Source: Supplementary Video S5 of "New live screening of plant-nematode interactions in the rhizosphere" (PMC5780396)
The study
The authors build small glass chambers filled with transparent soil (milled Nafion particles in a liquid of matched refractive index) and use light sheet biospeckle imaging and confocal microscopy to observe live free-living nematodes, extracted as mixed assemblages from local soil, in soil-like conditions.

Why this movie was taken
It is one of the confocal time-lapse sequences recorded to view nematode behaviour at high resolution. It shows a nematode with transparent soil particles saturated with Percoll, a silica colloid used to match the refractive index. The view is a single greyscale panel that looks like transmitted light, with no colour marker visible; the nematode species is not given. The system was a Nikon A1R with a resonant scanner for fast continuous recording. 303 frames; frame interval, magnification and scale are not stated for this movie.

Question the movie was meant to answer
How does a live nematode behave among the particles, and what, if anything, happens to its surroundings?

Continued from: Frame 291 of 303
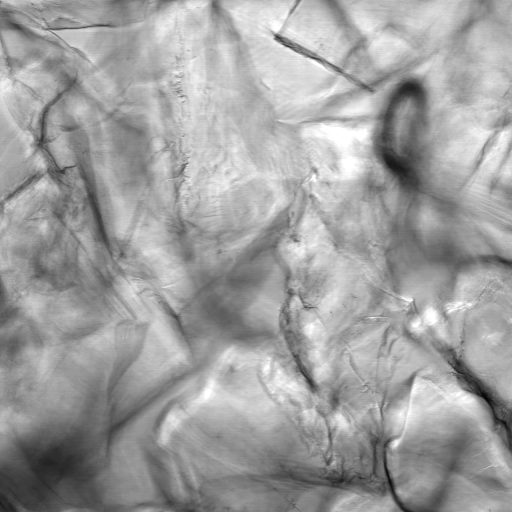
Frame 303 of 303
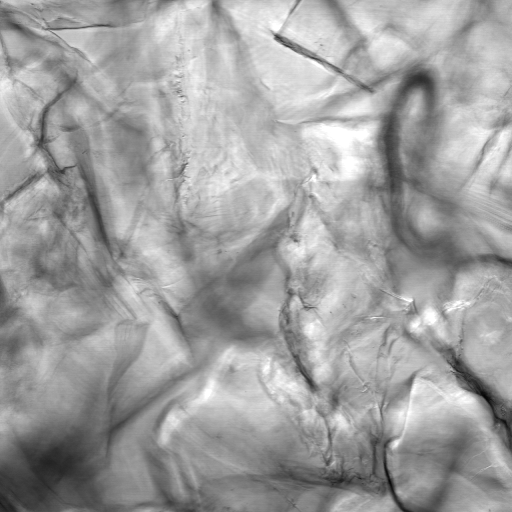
The worm unrolls its coil into a long, one-sided C, so a section that ran along the line of sight now probably lies closer to the focal plane. The lower dark knob stretches and pales steadily, and below it a faint limb sharpens into a curve passing toward the neighbouring particle edge. This supports my reading of the knob as a turn in depth; what I called the fold's lower end was only that turn, with more body beyond it.

The top bend persists, shifting slightly outward as its shorter limb blurs. The lower curve appears to turn the same way, so the same muscle band may be shortened at both ends, with partial relaxation or a roll between them. Neither body end is visible, so this could include some sliding, but it does not establish crawling.

The central cluster stays still, while the recently shoved grain eases back toward the worm by about half of its last shift, as if the push on it had slackened. The movie ends with the worm still reshaping itself within its pore, having visibly disturbed only loose material locally.

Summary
A nematode moves by shortening dorsal or ventral longitudinal muscle against pressurised body fluid and an elastic cuticle; bends become thrust only where the body pushes on something firm. This worm bent repeatedly in a Percoll-filled pore but gained little sustained ground. Times are frame numbers because the interval is unknown. It swept one half (1–18), then folded toward one side (by 32) and pulsed that fold, probably by varying contraction in one muscle band (32–78). The fold released to a nearly straight body in one frame (79). The worm then refolded, partly in depth (by 105), formed a C and U (132–142), and stacked into compact coils (181–290), with quick changes at 133, 143 and 216. The coil sprang open at 291 and unrolled into a long C by 303. Visible movement was strongest in the first 80 frames and fell several-fold later, though part of the later body was out of focus. A soft central cluster was nudged by the first sweeps, rocked by up to half a body width as the worm folded, and later stepped abruptly. Grains on the far-half side were pushed slightly at 86–87 and 289. Most other particle edges held still.

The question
Partly answered. The worm repeatedly folds, coils, extends and rolls within an open pore; it does not clearly crawl between particles. Withdrawal of its tapering end (254–290) is the best hint of sliding along its own length, but the leading end is unseen. That end is probably the tail: it is conical with dark contents almost to the tip, while the other end is blunt and pale. Its surroundings change locally. The central cluster moves in the same frames as close body movements (6–9, 43–70), and is displaced when the tapering end shoots out beside it (220), then springs back as that end withdraws (258). This is good evidence that the worm loads it, though contact and fluid pressure cannot be separated. The step at 161 comes while the worm is nearly still and other particles twitch too, so it is probably not the worm's push. The grain shifts are sudden and lie near the hidden half, but lack visible contact. Unseen depth and no worm-free control limit the answer.

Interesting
First, the fold pulses without switching sides (32–78). This could be sustained activation of one muscle band, an escape response, or restraint by the pore or viscous Percoll. In another sequence from this study, a worm among stained particles in labelled colloid also holds deep coils, so coiling is not unique to this animal. I am moderately confident of the pattern, less so of its cause, because rolling hides sidedness. Fast 3D imaging in Percoll, water and different pore sizes, with muscle calcium reporters in a tractable species, would test it.

Second, slow reshaping alternates with single-frame snaps (79, 133, 143, 216, 291). Stored elastic energy might be released, but rolling or skipped frames could contribute; the still background shows no clear jump at these frames. Confidence is low. Timestamped high-speed volumes would measure the speeds.

Third, the cluster behaves as a partly elastic solid. Its base, pushed aside by about a body width by 70, stays there until 198, then snaps most of the way back by 200, while its upper part remains displaced by about half a body width at 303, and nearby grains also keep part of their shift. Worm activity may therefore leave both reversible strain and lasting rearrangement. The displacements are measured; what triggers the delayed recoil is uncertain. Worm-free and immobilised-worm controls with particle tracking would separate pushing from slips in the packing.

